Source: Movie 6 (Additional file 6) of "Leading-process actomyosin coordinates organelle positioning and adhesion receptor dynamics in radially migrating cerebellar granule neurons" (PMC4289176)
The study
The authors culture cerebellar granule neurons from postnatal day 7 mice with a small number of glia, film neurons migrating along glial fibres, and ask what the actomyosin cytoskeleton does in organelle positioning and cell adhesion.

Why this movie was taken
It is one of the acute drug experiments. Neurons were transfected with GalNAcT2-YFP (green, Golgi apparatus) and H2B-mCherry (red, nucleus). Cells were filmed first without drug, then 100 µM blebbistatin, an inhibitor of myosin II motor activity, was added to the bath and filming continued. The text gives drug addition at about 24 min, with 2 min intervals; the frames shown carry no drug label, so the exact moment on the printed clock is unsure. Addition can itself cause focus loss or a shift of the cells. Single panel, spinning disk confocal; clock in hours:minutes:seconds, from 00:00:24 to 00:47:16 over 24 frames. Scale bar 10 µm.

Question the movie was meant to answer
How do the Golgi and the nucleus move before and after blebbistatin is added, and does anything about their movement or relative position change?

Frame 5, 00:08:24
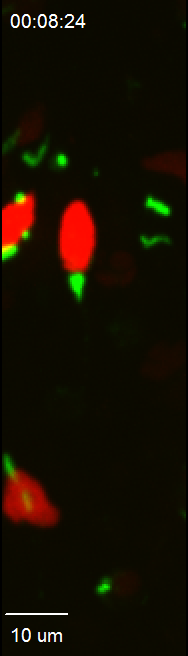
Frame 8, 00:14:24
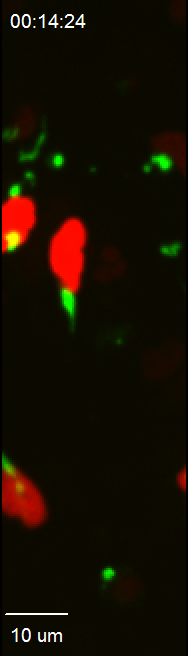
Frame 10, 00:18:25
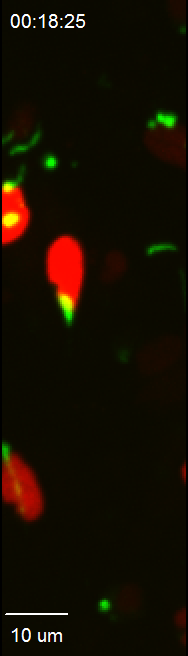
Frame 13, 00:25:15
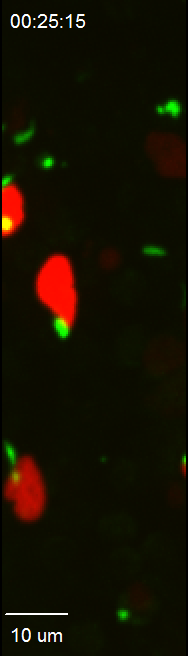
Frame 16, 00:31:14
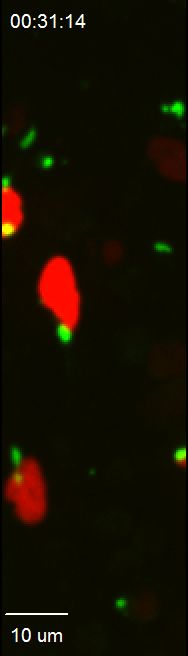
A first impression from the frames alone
A second long-range Golgi movement stops abruptly just after the haze appears. Seen: from 06:25 to 21:15 this Golgi travels roughly 18-19 µm away from the central neuron's heading, more than 1 µm per minute and faster than the central cell. Between 21:15 and 23:15 it stops, slips back about 1 µm, and then stays within about 1 µm until the end. The notes record its movement and its crossing of a nucleus, but not this halt. Inference: it acts as a second, oppositely directed indicator of drug response and stops faster than the central nucleus, which coasts for several more minutes. That weakens the reading that a single neuron happened to pause, and it cannot be whole-field drift. A leading Golgi may depend on myosin II more immediately than a trailing nucleus does.

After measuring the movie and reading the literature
Second Golgi also stops when blebbistatin arrives
One oppositely moving Golgi at the edge of the movie really does stop at about the moment blebbistatin seems to enter the dish, which is one more case of what the paper reports and does not show that a Golgi stops sooner than a nucleus.

No vehicle movie of migrating cells is available, so cause cannot be shown here, and the one test of Golgi-before-nucleus came out against the first reader.

Two Golgi travel in opposite directions. The central neuron moves down, its Golgi in front. At the right border one other Golgi lies below a dim nucleus, rises along it, crosses it at frames 8-10 and ends above it. It covers 18.75 µm between frames 4 and 11, at over twice the central nucleus's speed, then makes no net vertical progress over frames 13-24. This is one Golgi in one movie, and the reader saw it correctly.

The clock interval 18:25-21:15 is longer than the others, and green background rises in the next frame. Blebbistatin fluoresces, and the jasplakinolide movie has the break without the green rise. Addition there is likely, though inferred and earlier than the stated 24 min. The Golgi's change point lies in or next to it.

Some details shrink. An uneven field shift and merging lobes contribute to the 1 µm slip back, and the border hides later sideways motion.

Of seven Golgi objects tracked, five fall to about a third or less of their earlier step speed, while two, the lower-left strand and the bottom one, keep moving. An untreated Golgi in Movie 3 also stops advancing, from 0.48 to 0.04 µm/min, without drug. A halt alone is therefore not diagnostic. That Golgi keeps jittering at 0.40 µm/min, against 0.16 in the halted one, which favours a drug effect but rests on one control cell. I put drug arrest at about 65% and a spontaneous end of stroke at about 23%.

The mechanistic claim compared one cell's Golgi with another cell's nucleus. In the central cell, Golgi and nucleus change at 22.5 and 22.0 min, overlapping, and the Golgi is later in a shorter fit. Beside the second Golgi, the nucleus stopped before the likely addition. The paper says the organelles stop nearly simultaneously.

The paper reports this arrest in 48 Golgi and 36 cell bodies. Fig. 2A uses this movie and crops out this Golgi; Fig. 3, Fig. 6 and S1-S3 do not add it. What is left as new is one uncropped example. The dim nucleus's 3 µm slip back is a loose end, weakened by cropping, uncertain ownership and its absence in the central cell.

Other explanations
1. Spontaneous end of a Golgi advance falling at addition: about 23%. For: the Golgi had just passed the dim nucleus and stood 7-8 µm beyond it, like the central Golgi's 6-7 µm lead; an untreated Golgi stops advancing for about an hour; Movie 7's passing Golgi slowed before its clock break. Against: timing at the break; other Golgi quieten too; untreated slow phase keeps more jitter, though in one cell only.

2. Mechanical disturbance, refocus or light stress at addition: about 10%. For: shift at frame 11; Methods exclude 26-32 min for focus loss and cell movement; blebbistatin is phototoxic in blue light. Against: arrest lasts 26 min; authors report the same with red-light probes, data not shown.

3. Different Golgi entering focus: about 2%. Against: one bright blob on the path in every frame, with a satellite lobe persisting in frames 7-11.

Border cropping cannot make the y stop but hides later x motion.

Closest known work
PMC4289176 (source, opened) is the nearest: same arrest of Golgi and nucleus by 100 µM blebbistatin in the same cells. Left as new: only that one cropped-out, oppositely moving Golgi behaves the same way.

PMC5331215 (opened): blebbistatin halts drebrin translocation in migrating granule neurons; different marker, no Golgi timing in the passages read.

PMC4886532 (opened): blebbistatin fluoresces, precipitates above about 10 µM and disturbs the GFP channel; supports reading the haze as drug.

PMC4522564 (abstract only): synchronous centrosome and nucleus movement in interneurons.

PMC3478636 and PMC6724882 (cited for Golgi dynamics and rear myosin in tangentially migrating neurons): not in the open collection, not read.

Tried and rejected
Golgi-first arrest: rejected in the one cell that can be tested. Whole-field drift as cause: rejected by opposite motions and local registration. Swapped object: rejected by frame-by-frame view. Threshold dependence and duplicate frames: none. Spontaneous halt: tested in one untreated migrating Golgi, which does stop advancing, so this rival was raised. Change points move by 2-4 min with the frames fitted, so ordering within that is not claimed. Faint nucleus tracking failed at a high threshold and was redone. Local registration favours near-even pixel steps, so shifts under 2 px are not trusted.

